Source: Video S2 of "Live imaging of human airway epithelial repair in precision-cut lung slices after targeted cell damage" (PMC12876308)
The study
The authors use a femtosecond laser to destroy about ten neighbouring airway epithelial cells in living human precision-cut lung slices (300-400 µm thick, from tumour-free parts of resected lung), then film the tissue over hours to study its response to a small, local injury.

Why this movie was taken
It follows nuclei in and around the injured airway lining. A single greyscale panel shows one airway, with epithelial cells lining an open lumen. Nuclei are stained with NucSpot Live 650; connective tissue structures also appear, through strong autofluorescence, so not everything bright is a nucleus. Each frame is a maximum-intensity projection of a confocal stack spanning ±25 µm around the ablation plane. A red arrow marks the ablation site. The series runs from before ablation to 24 h after; in the study, images were taken every 10-60 min up to at most 13 h, then again at 24 h, so expect a time jump before the end. Printed times are hours post laser. The file opens with a title card. Scale bar 50 µm.

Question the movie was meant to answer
What happens to the cells at and around the ablation site over the following day, and does it differ from the rest of the airway lining?

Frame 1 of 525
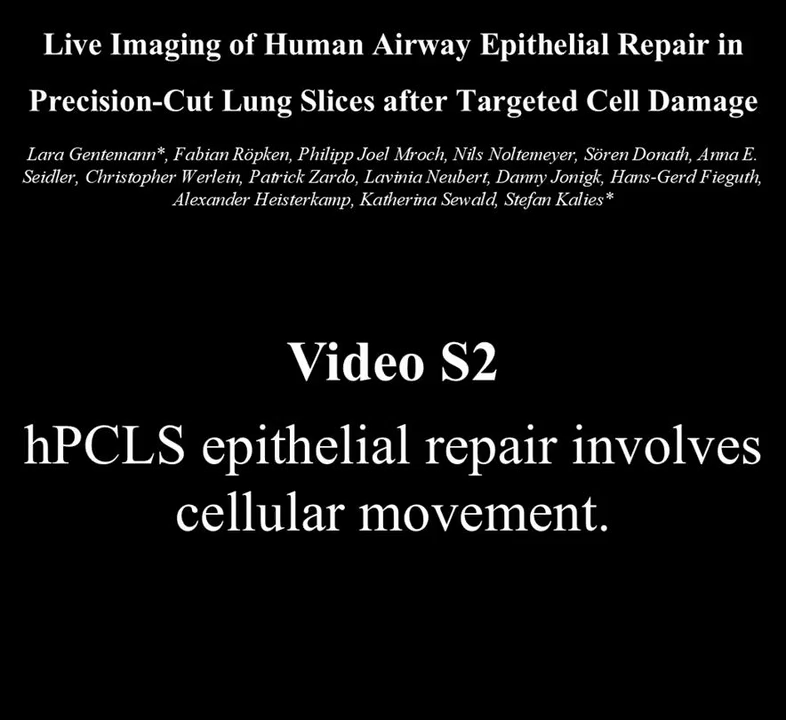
The system is the lining of a human airway kept alive in a lung slice. In intact human airways, ciliated cells move mucus along the lumen, secretory cells supply it, and basal cells, anchored to the basement membrane, serve as progenitors. Tight and adherens junctions join the cells into a barrier, and beneath them lies connective tissue with fibroblasts, smooth muscle and autofluorescent elastin and collagen. The slice has no blood flow, so repair must rely on cells already resident there.

The laser will kill about ten neighbouring epithelial cells. In other epithelia, survivors close such a small gap within hours by spreading and crawling in, by contracting an actin cable, or by extruding dying cells; division usually contributes later. NucSpot marks DNA, so nuclear positions can report migration, crowding or loss, but not junctions, cilia or cell identity. Because the projection flattens about 50 µm of depth, nuclei that overlap may lie in different layers.

No tissue is visible yet: this frame is a title card, so the state of the epithelium is unknown. Its statement that repair "involves cellular movement" is the authors' conclusion, which needs testing by comparing nuclei near the wound with those elsewhere along the airway.

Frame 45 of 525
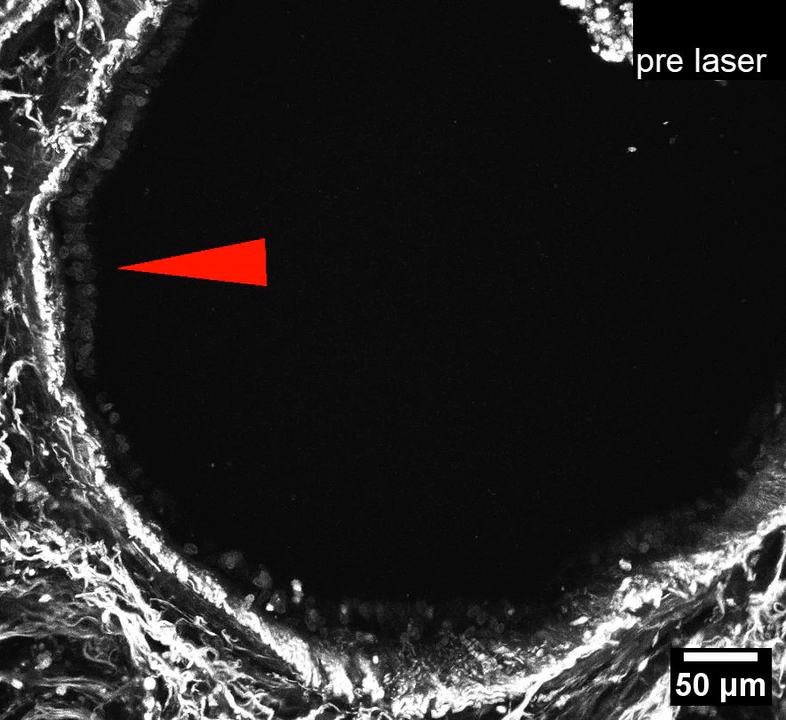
Before injury, the airway lining at the target site is a continuous epithelium, giving a baseline against which to judge loss and repair. Beside the arrow tip, dim nuclei sit close together, one to a few deep, in a band roughly 20 µm thick facing the open lumen. A narrow dark strip separates them from the intensely bright layer beneath; it probably contains unstained basal cytoplasm and basement membrane. The bright layer and its wavy fibres fit autofluorescent elastin and collagen, which will serve as landmarks for telling cell movement from slice drift.

The lining is already uneven without the laser. Further along the wall, past the target, visible nuclei become sparse and rounder, and a few small, very bright bodies lie among them. These could be dying cells with condensed chromatin or autofluorescent debris; slicing damage, or uneven staining and depth, might explain the patchiness. Later gaps or rounded nuclei there cannot automatically be blamed on the wound.

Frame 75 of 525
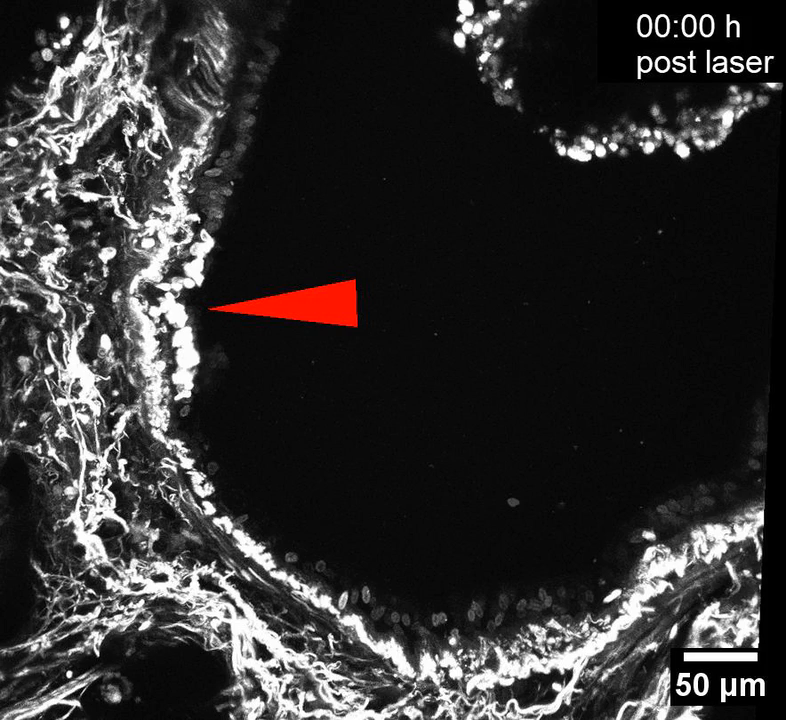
The laser has wounded the lining: at the arrow tip, a narrow notch opens from the lumen toward the connective tissue, interrupting the once continuous band of nuclei. On both sides, epithelial nuclei have gone from dim to intensely bright along roughly 110 µm of wall, while those further along remain dim. Ruptured membranes probably let extra NucSpot in and damage exposes more DNA; laser-induced autofluorescence could add to the signal, as it does in laser-injured airway organoids (PMC10514509). The bright nuclei outnumber the roughly ten targeted cells, partly because several depths are superimposed, but bystander damage is likely. Brightness alone cannot prove death.

Beneath the wound, the autofluorescent layer still runs on, suggesting the epithelium was hit while its underlying matrix was largely spared. A rounded mass packed with nuclei in the far lumen, either a fold or a loose clump of cells, was already bright before the laser, so bright staining is not unique to ablated cells. The whole wall has shifted together, connective tissue included, which is slice displacement and not migration.

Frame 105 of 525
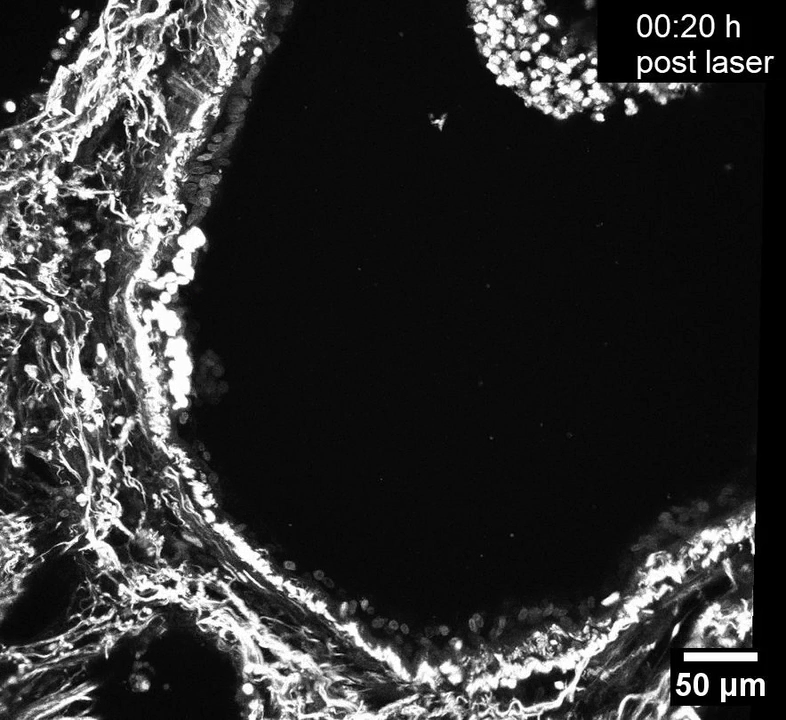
Twenty minutes after injury, the lining has not begun to close the wound visibly. The notch still opens to the lumen, with bright nuclei along its flanks and base, and no dim neighbouring nuclei have entered it. The damaged nuclei look brighter, rounder and more merged, probably because NucSpot keeps binding DNA in leaky or dying cells, perhaps with some nuclear swelling.

The bright patch still spans roughly 110-120 µm and ends abruptly beside dim, elongated nuclei. Damage therefore seems to have been set at or soon after the pulse, without spreading cell to cell. In other epithelia, calcium signals and actin assembly start within minutes, but this stain would not reveal them.

A faint cluster of rounded nuclei on the lumenal side of one flank is clearer now. It could be loosened cells, but the distant nuclear mass and connective fibres also changed appearance, suggesting a shift in sampled depth, so lining from another depth is equally plausible.

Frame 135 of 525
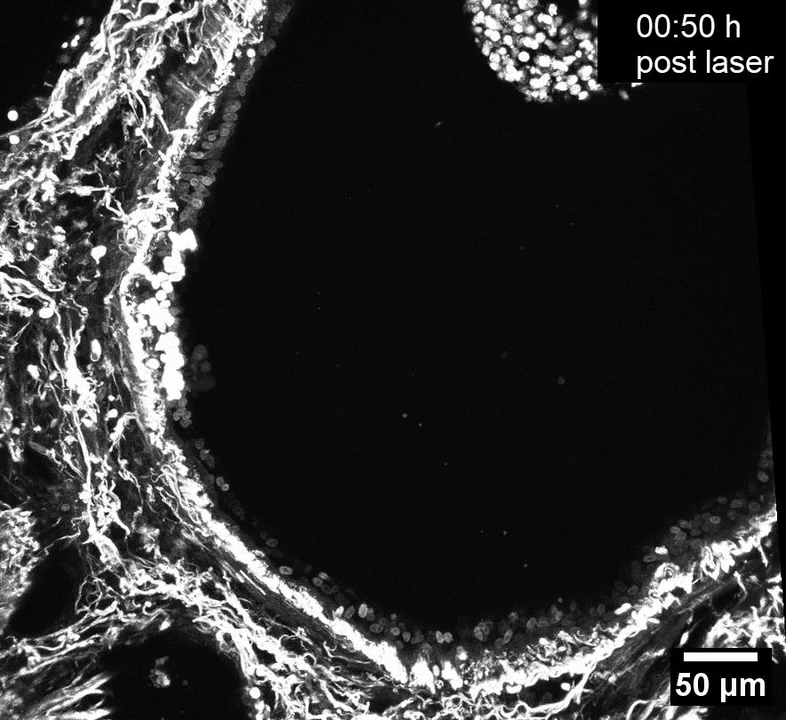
Fifty minutes after injury, the wound is still occupied by damaged cells, and repair is not yet evident. The intensely stained nuclei still span about 110 µm, so death or leakiness has not spread visibly into the neighbours. Individual bright nuclei are rounder and easier to separate, consistent with shrinkage or chromatin condensation, though a changed viewing depth could do the same. The notch looks shallower because a chain of these bright nuclei now bridges it; no dim survivor nuclei sit in its mouth. Behind the chain, between corpses and matrix, lie small pockets of dim tissue, one with a faint nucleus, so some unbleached-looking, less damaged cells probably remain at the base of the wound.

On one flank, surviving nuclei remain packed and elongated across the epithelium, as expected for a pseudostratified lining that has not flattened to migrate. The faint lumenal cluster has moved with the wall, favouring attached lining at another depth over loosened cells.

Far from the wound, more nuclei have become visible, too many for division in 30 minutes. Slice movement and dye uptake probably explain this, so the earlier sparseness there was at least partly a sampling effect.

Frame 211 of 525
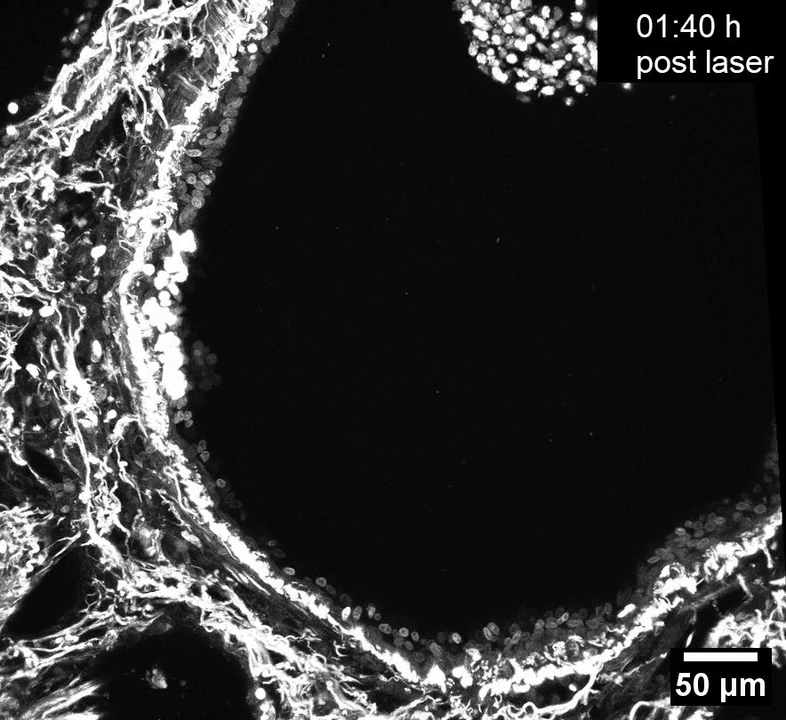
The damaged cells beside the notch begin to come away from the wall, while the rest of the patch holds its place. The bright nuclei at the notch base, which had lain against the matrix, swing a few micrometres toward the lumen and close up the notch mouth, leaving one round bright nucleus behind as the dim pocket under them opens. Matrix and lower cluster scarcely move over these 50 minutes, so slice drift does not explain it. Neighbours pushing beneath the corpses could do this: in cultured kidney monolayers, lamellipodia seal the base under a laser-killed cell within about 30 min (PMC7810754). Dead cells rounding up and losing adhesion would look the same here.

The patch still spans about 110-120 µm, nothing is shed into the lumen, and no dim survivor nucleus can be followed among the bright ones. Nuclei on the upper flank remain crowded and elongated; the sparse ones below the patch hold their places.

Far along the wall, the autofluorescent band breaks up at one hour and is whole again ten minutes later, which points to the slice shifting in depth and not to a tissue response.

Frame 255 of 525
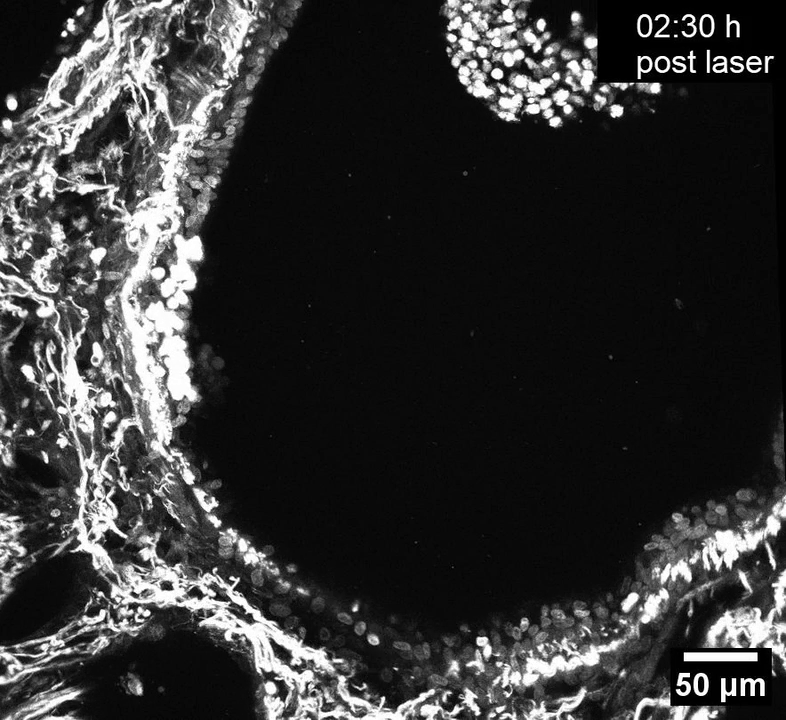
The damaged cells beside the notch continue to edge outward by a few micrometres, while the lower cluster is neither shed nor replaced. A single round bright nucleus now stands apart near the matrix, and the dim pocket around it is wider, so the corpses are parting from their base and not just rounding up. The stain cannot tell whether living cells are filling that pocket. The whole patch still spans about 110 µm. The upper flank's elongated survivors look more numerous and distinct right up to the patch edge, but none clearly passes among the bright nuclei, so this is not yet evidence of migration.

The largest change lies away from the wound, and mostly in the last half hour. The continuous autofluorescent band breaks into fragments, as it did briefly at one hour, and larger, rounder epithelial nuclei appear where it had been. Matrix breakdown or cell invasion this fast is unlikely. The slice has more probably tilted or shifted in depth, showing the sloping lining more face-on; the distant nuclear mass also extends further into the lumen. Nuclear counts there cannot be compared with earlier ones.

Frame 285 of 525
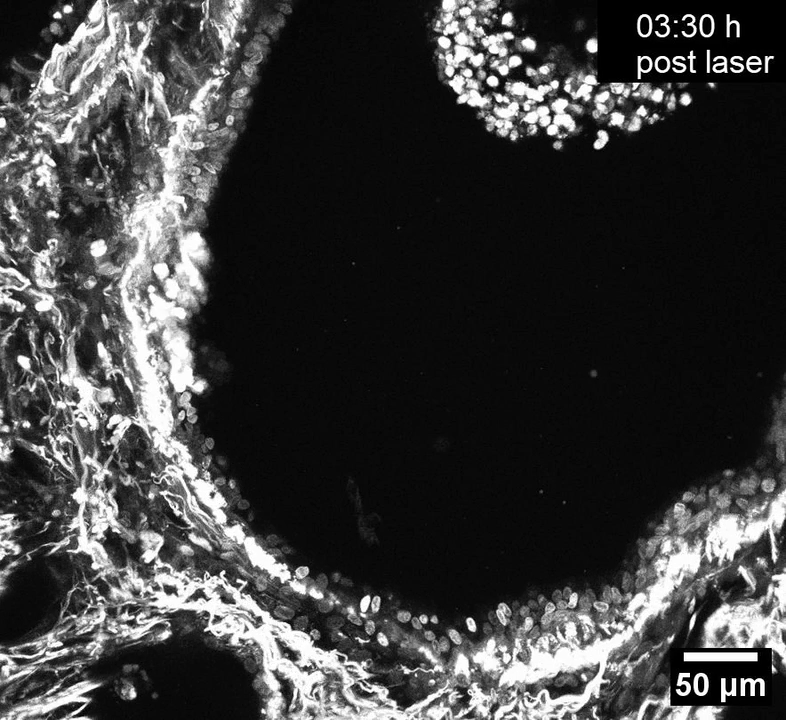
The upper damaged cluster is being displaced further into the lumen, by about 4 µm in an hour, while the lower cluster and the flanking lining move less than 1 µm. This continues the slow lift begun earlier; neighbours pressing beneath the corpses or spreading loss of adhesion could drive it. In the last half hour the patch also turns hazy and less uniformly bright, but connective tissue fibres blur too, so this is more likely a focus change than chromatin breakdown. At three hours one bright nucleus also juts into the lumen from the lower end, and it is still there now. The patch still spans about 110 µm, and nothing visibly detaches.

At the lower flank, several oval survivor nuclei now line the wall right up to the patch, where few were visible before. They appear within half an hour and then hold position, which favours newly sampled lining over steady crawling.

Further along the wall, the fragmented autofluorescent band is continuous again. This supports slice movement over matrix breakdown, and means nuclear counts there still cannot measure repair.

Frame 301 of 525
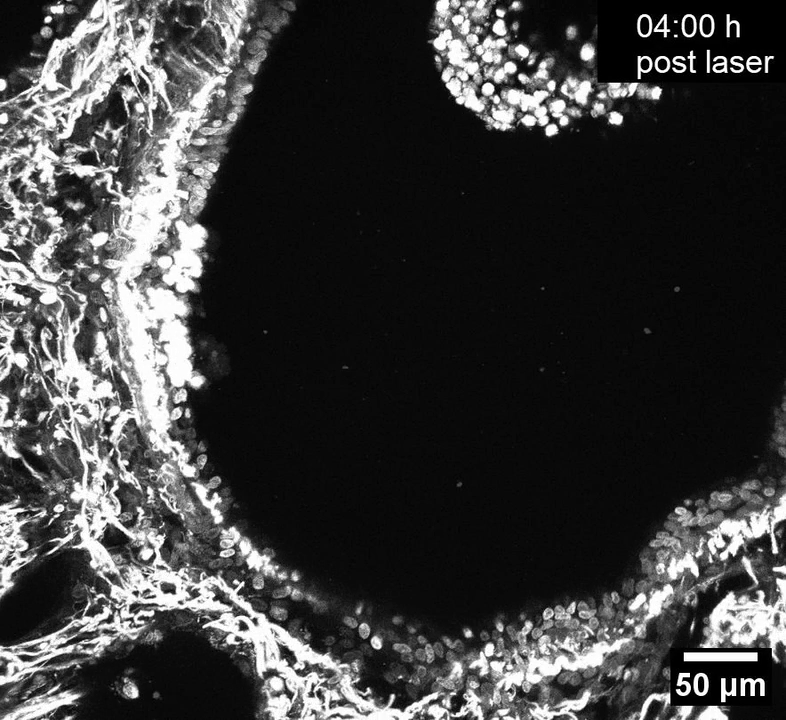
The wound remains packed with dead or leaky cells at four hours, and the corpses are intact enough to move as a unit. Their nuclei are again intensely bright, rounded and sharply outlined over about 110 µm of wall, so the earlier haze was mostly a depth or focus effect and not chromatin dissolving; connective tissue fibres and distant nuclei sharpened too.

The upper cluster stands about 8 µm further into the lumen than the lower one, as it did in the blurred frame, so the lift survives refocusing and is probably real. Living neighbours squeezing beneath it, or loss of adhesion, could hold it there; none of the corpses has detached. A dim nucleus now shows on the cluster's lumenal face; it may be a less damaged epithelial cell carried outward or an immune cell on the corpses, which this stain cannot separate.

Survivors still do not advance from the flanks. Elongated nuclei stay crowded across the epithelium on the upper flank, and the oval nuclei touching the lower edge hold their places. Further along the wall, the autofluorescent band is fragmented again and more rounded nuclei appear, a reversible pattern that fits slice movement better than repair.

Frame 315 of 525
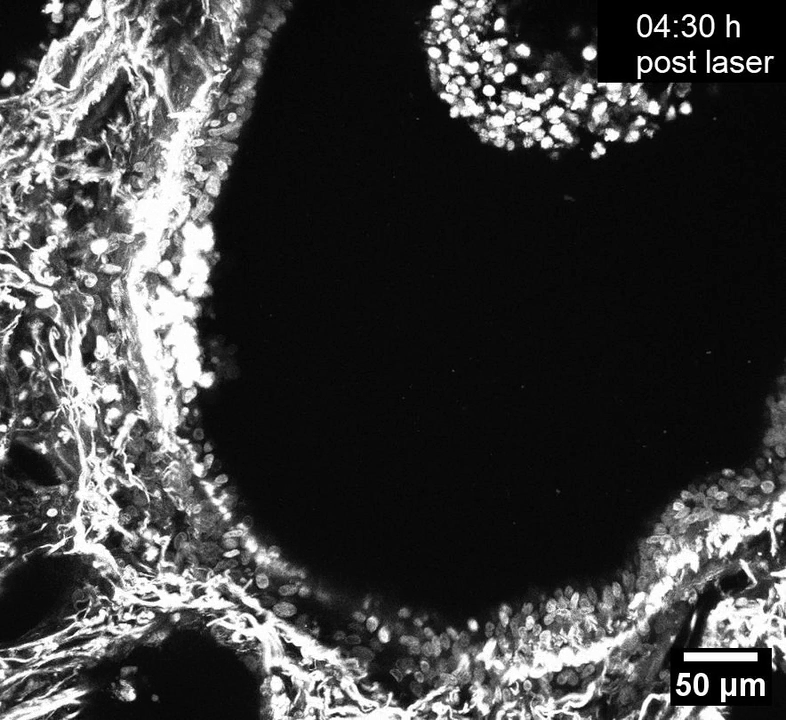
The wound is still held by its dead or leaky cells at four and a half hours, and their clearance pauses. Their intensely stained nuclei keep the same clustered order over about 110 µm of wall, so neither detachment nor disintegration is under way. The upper cluster still stands about 6 µm further into the lumen than the lower one, some 2 µm less than half an hour ago; it remains roughly level with the flanking lining, so the small change is more likely wall movement than corpses settling back. The dim nucleus on its lumenal face moves with it.

Survivors next to the patch do not advance into it. Elongated nuclei still crowd the upper flank. At the lower edge, fewer nuclei are distinct than half an hour ago, which argues against a gathering migratory front there.

More rounded stromal nuclei show between fewer sharp fibres, but the fibres themselves changed too, so newly sampled depth explains this better than cells recruited to the wound. The wounded wall and the distant nuclear mass have both moved slightly into the lumen. Slice settling is likely; smooth muscle contraction, possible in living lung slices, cannot be excluded.

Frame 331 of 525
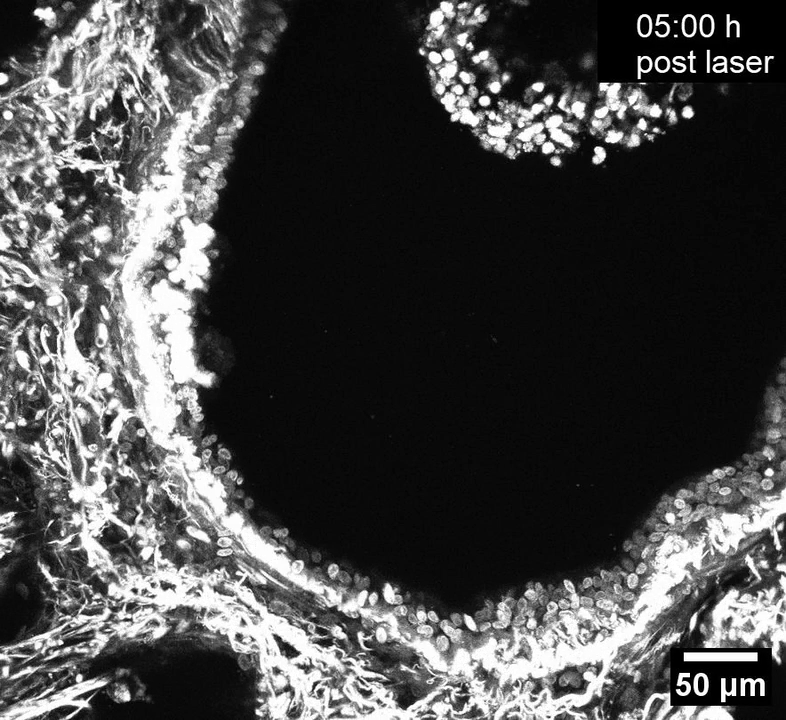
The upper damaged cluster resumes its move away from the wall at five hours, gaining about 4 µm on the lower cluster in half an hour. Several dim nuclei lie between it and the matrix, beside the single bright nucleus left behind, so living-looking cells probably occupy the space the corpses are vacating. Survivors could be wedging beneath and lifting them, or residents at the base could simply be uncovered. The intensely stained nuclei still span about 110 µm, and the bright nucleus jutting from the lower end since three hours now sits on a short tongue. The dim nucleus on the upper cluster's lumenal face stays attached. A faint, hazy mass in the lumen beside the patch looks larger; it could be loosened cells or debris, though nothing bright has visibly detached.

A tight group of small oval nuclei now abuts the lower edge, where only a few showed before. Crowding there would fit survivors moving toward the wound, but the autofluorescent band became continuous and distant nuclei sharpened in the same half hour, so newly sampled depth is at least as likely.

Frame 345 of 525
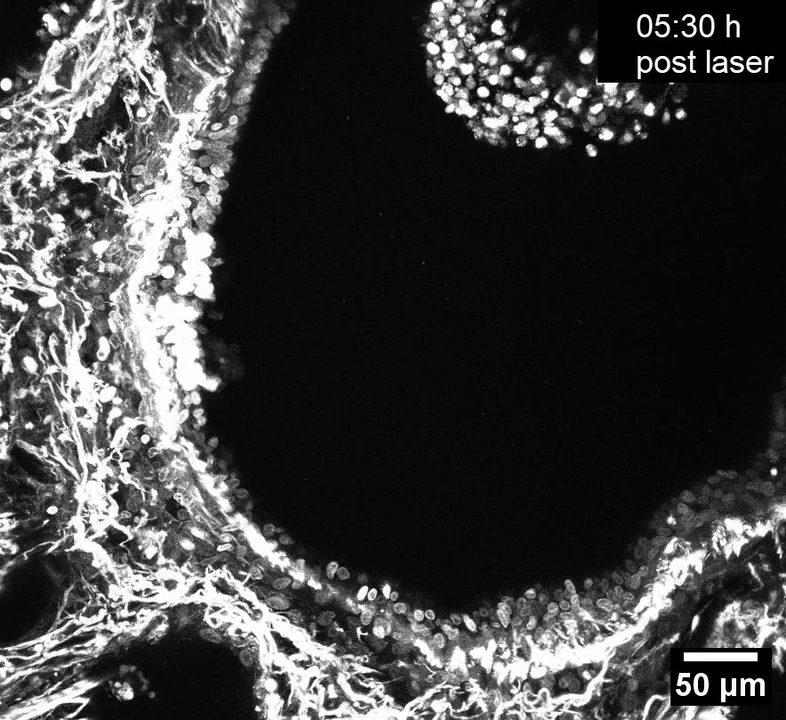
The damaged cells stay partly separated from the wall, but they are not yet being cleared. The upper cluster still stands about 9 µm further into the lumen than the lower one, with dim nuclei in the space behind it, and the short tongue of bright nuclei persists at the lower end. There is no further gain in this half hour, so the lift proceeds unevenly. Survivors could be working underneath, or dead cells could simply be losing adhesion. The patch still spans about 105-110 µm, and nothing bright has detached. The faint lumenal mass remains beside it but has not grown clearly.

No survivor is seen entering from the flanks. Elongated nuclei on the upper flank are sharper, while nuclei beyond the lower edge are less distinct, so an advancing front is not supported there.

Far from the wound, several recognisable nuclei keep their positions and neighbours, suggesting that this lining is not migrating. Nuclei further along have dimmed as a group while the adjoining matrix changed appearance, favouring a depth shift over cell loss.

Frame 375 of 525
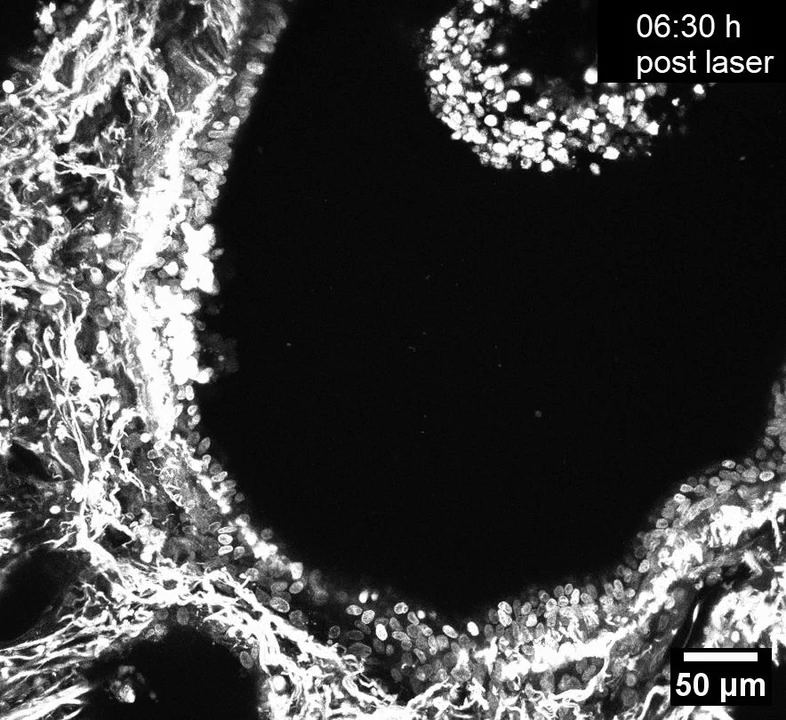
The upper group of damaged cells is being raised further off the wall, while the rest of the patch stays put. Over this hour it gains about 4 µm on the lower cluster and now stands some 13 µm further into the lumen, continuing a slow lift that a single-frame depth effect cannot explain. Dimmer tissue and a few smooth nuclei occupy the space between it and the matrix. Survivors could be wedging underneath, or the corpses could be losing adhesion as a clump; no nucleus can be followed moving in, so the first remains a guess. One bright nucleus still juts from the lower end without detaching, and a dim nucleus still rides on the upper cluster's lumenal face. The patch spans about 105 µm, and nothing bright has been shed.

Oval survivor nuclei line the wall up to the lower edge without entering the patch. Far away, nuclei brighten and sharpen in the last half hour while the autofluorescent band fragments again and the distant nuclear mass extends further into the lumen. Slice movement explains this better than division or a tissue-wide response.

